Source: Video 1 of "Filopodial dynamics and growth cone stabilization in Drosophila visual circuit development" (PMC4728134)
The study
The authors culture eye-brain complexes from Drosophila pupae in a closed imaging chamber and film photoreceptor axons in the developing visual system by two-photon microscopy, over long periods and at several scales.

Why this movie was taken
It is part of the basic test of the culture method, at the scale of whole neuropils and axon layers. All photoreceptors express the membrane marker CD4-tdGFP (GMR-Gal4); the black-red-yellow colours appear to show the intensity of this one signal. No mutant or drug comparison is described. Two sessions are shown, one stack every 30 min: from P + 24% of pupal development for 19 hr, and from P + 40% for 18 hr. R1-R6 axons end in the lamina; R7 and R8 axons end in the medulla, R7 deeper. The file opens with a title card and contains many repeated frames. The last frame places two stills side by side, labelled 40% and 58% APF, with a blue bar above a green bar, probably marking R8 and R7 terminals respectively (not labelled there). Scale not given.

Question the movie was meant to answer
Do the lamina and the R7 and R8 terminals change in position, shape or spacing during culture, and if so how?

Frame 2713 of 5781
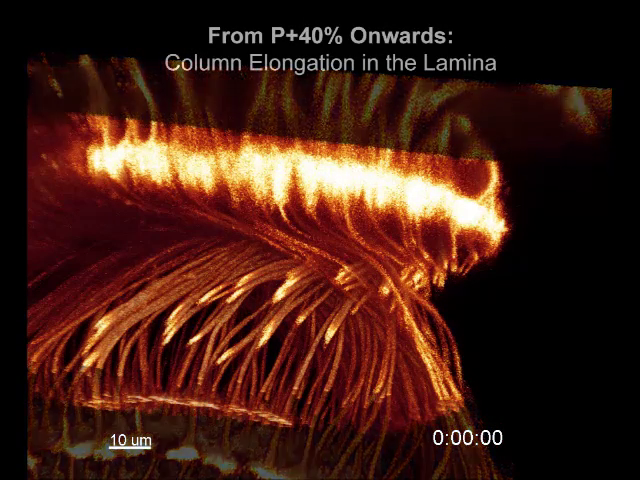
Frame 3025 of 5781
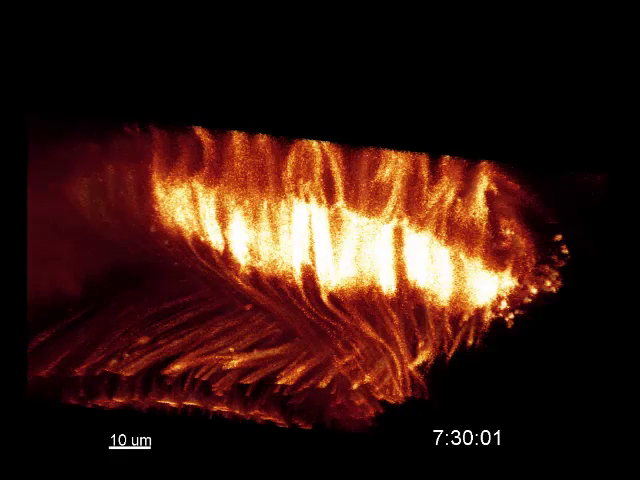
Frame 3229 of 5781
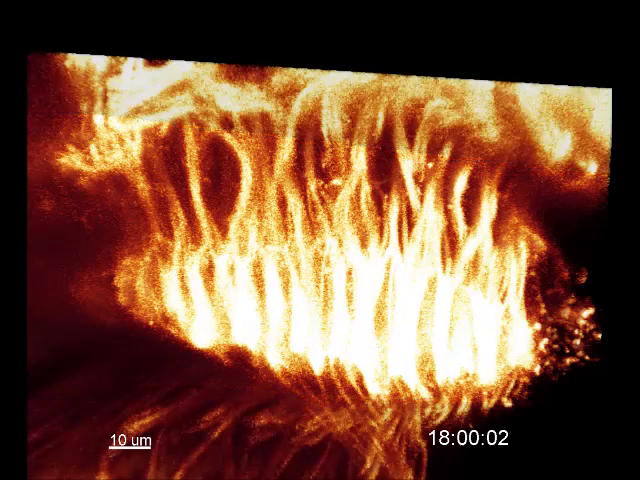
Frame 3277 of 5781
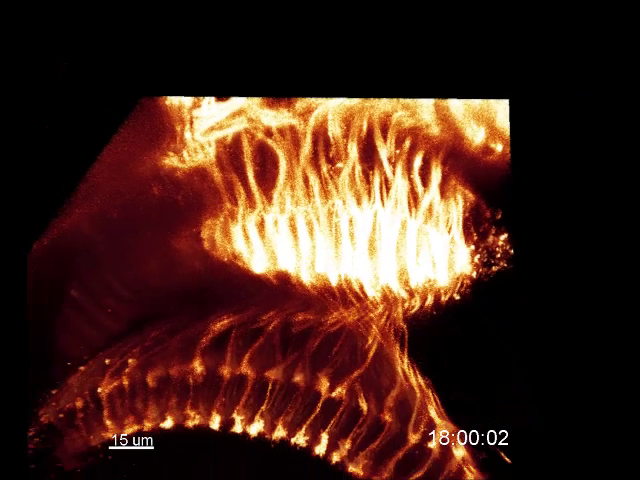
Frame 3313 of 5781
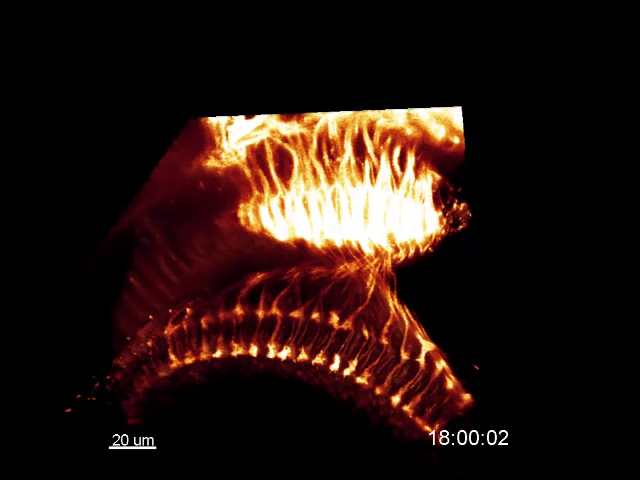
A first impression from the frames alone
The chiasm shortens by roughly as much as the lamina deepens. Seen: the lamina's inner face lies roughly 40-47 µm from the R8 row at the start and about 27-28 µm at 18 hr (my rough reading from the scale bars), while the lamina deepens by about 20 µm. In the medulla close-up the axon convergence and then the lamina enter the view by 10-18 hr. Inference: lamina columns may grow inward into chiasm territory, so the R7/R8 axon stretch that crossed the chiasm becomes enclosed in the lamina with little change in total length. The notes mention squeezing of the tract but not this possible length budget.

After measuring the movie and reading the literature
Thickening lamina narrows the gap to the medulla
In one cultured fly brain, the first visual relay thickens by about 16-27 µm while the axon-crossing zone beneath it narrows by about 27 µm and the axons in it lean over; whether the axons keep their length was not measured.

What could not be tested comes first. Whether R7 and R8 axons keep their length needs single axons traced in 3D, and this rendered movie does not allow it. What pushes what was not tested either. The gap itself is visible over time in only one culture.

Between 40% and about 58% of pupal life, R1-R6 build the lamina by extending inward, while R7 and R8 axons pass through it, cross in the first chiasm and end in the medulla. The first reader saw the chiasm lose about as much depth as the lamina gains, and proposed that axon length passes from one compartment to the other.

The observation holds in that one culture. The gap from the lamina's inner face to the R8 row falls by about 27 µm, from about 60 to 33, at 5 of 5 brightness thresholds. The lamina thickens by 16-27 µm depending on threshold, so equality is loose. In the fixed close-up both faces first shift together for about an hour, partly settling; then the inner face advances much further than the outer. Against a purely inward growth, the outer face approaches R8 by 0 to 10.7 µm depending on threshold. Tilt of the view is unlikely as main cause, since thickness, layer spacing and widths do not shrink with the gap.

The interpretation is half supported. Inward growth into chiasm space fits. Constant axon length is not shown. Axons just above R8 lean more, from 7 to 36 deg, though unevenly, and the approach of the crossing point contributes to this by geometry. In Video 5, 2 of 2 sparsely labelled bundles lean more at the end, one of them only late. Rough in-plane paths from the crossing point to R8 changed little at 4 of 9 landmarks, all on the left, and shortened by 7-16 µm at the other 5, including one far from the crossing. Balance is therefore possible for some columns and doubtful for others; columns were not matched.

The source paper reports that lamina and distal medulla thicken in culture and in vivo, with R7 displaced passively. Figure 1m-p shows the narrower gap without comment; my readings agree in direction in 2 of 2 pairs, but give gain-to-loss ratios of 1.9 and 0.5. Proximal extension of R1-R6 from about 42 h is known. I did not open Figure 2-figure supplement 2, which tests cultures under other conditions.

Left as new is a measured size and time course of a change that known lamina growth would lead one to expect. Interest is low to moderate.

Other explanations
1. View tilt or a different cut plane as main cause, 7%. Against: pure tilt would need about 57 deg of foreshortening, yet lamina thickness and R8-R7 increase, and lamina width (88 vs 85 µm) and R8 row length (118 vs 123 µm) hold; the fixed-camera close-up changes smoothly. For: the volume edge has a slightly different slope in the two wide frames, so some effect on the numbers is likely.
2. Settling, drift or compaction of the whole tissue as main cause, 18%. For: both faces shift together in the first hour; the outer face may approach R8 by up to 10.7 µm; one culture. Against: most inner-face motion comes with thickening; Figure 1o-p in vivo also shows a narrower gap, though in different fixed brains.
3. Display saturation inflating the lamina as main cause, 3%. It clearly affects thickness (16-27 µm), not the gap loss.
4. Axon length conserved, the reader's idea, 15% as a general rule. Central and right landmarks allow it (5 of 9); left ones do not (4 of 9).
5. Slack axon bending in the chiasm. Video 5 axons arch over; whether they are slack is untested.

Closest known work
Nearest: PMC4728134 (source, opened): lamina and distal medulla thicken from P+40%; R7 passive. Same images. Left as new: only the size and time course of the gap loss and of axon tilt, in one culture.
PMC3691217 (opened by passages): R1-R6 axons turn 90 deg at about 42 h APF and extend proximally in the cartridge. Same inward growth; no chiasm measure.
PMC8565740 (opened by passages): R3/R4 extension in the lamina plexus; no chiasm result in the passages read.
PMC5936066 (opened by passages): R7/R8 cross a chiasm with antero-posterior inversion; no change in depth in the passages read.
PMC5561127 (abstract only): zebrafish axons lengthened by moving cell bodies; loose parallel.
Seven searches showed no paper measuring first-chiasm depth in the pupa. Closed and older literature was not searched.

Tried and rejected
My earlier reading that columns far from the crossing keep their length and near ones shorten was withdrawn: it held on the left (4 of 9) but failed at the far right landmark. Threshold 300 for lamina thickness was dropped because it merged with axons above. Video 2 axons are clipped; Video 4 shows terminals. In Video 5 axons leave the field and the camera shifts between sessions, so only tilt was used, over regions chosen by hand: left bundle 28.1, 27.5, 26.8, 38.1, 36.0, 39.6 deg (no rise in the first three views); right bundle 12.3, 19.2, 21.5, 35.3, 63.0, 59.8 deg.

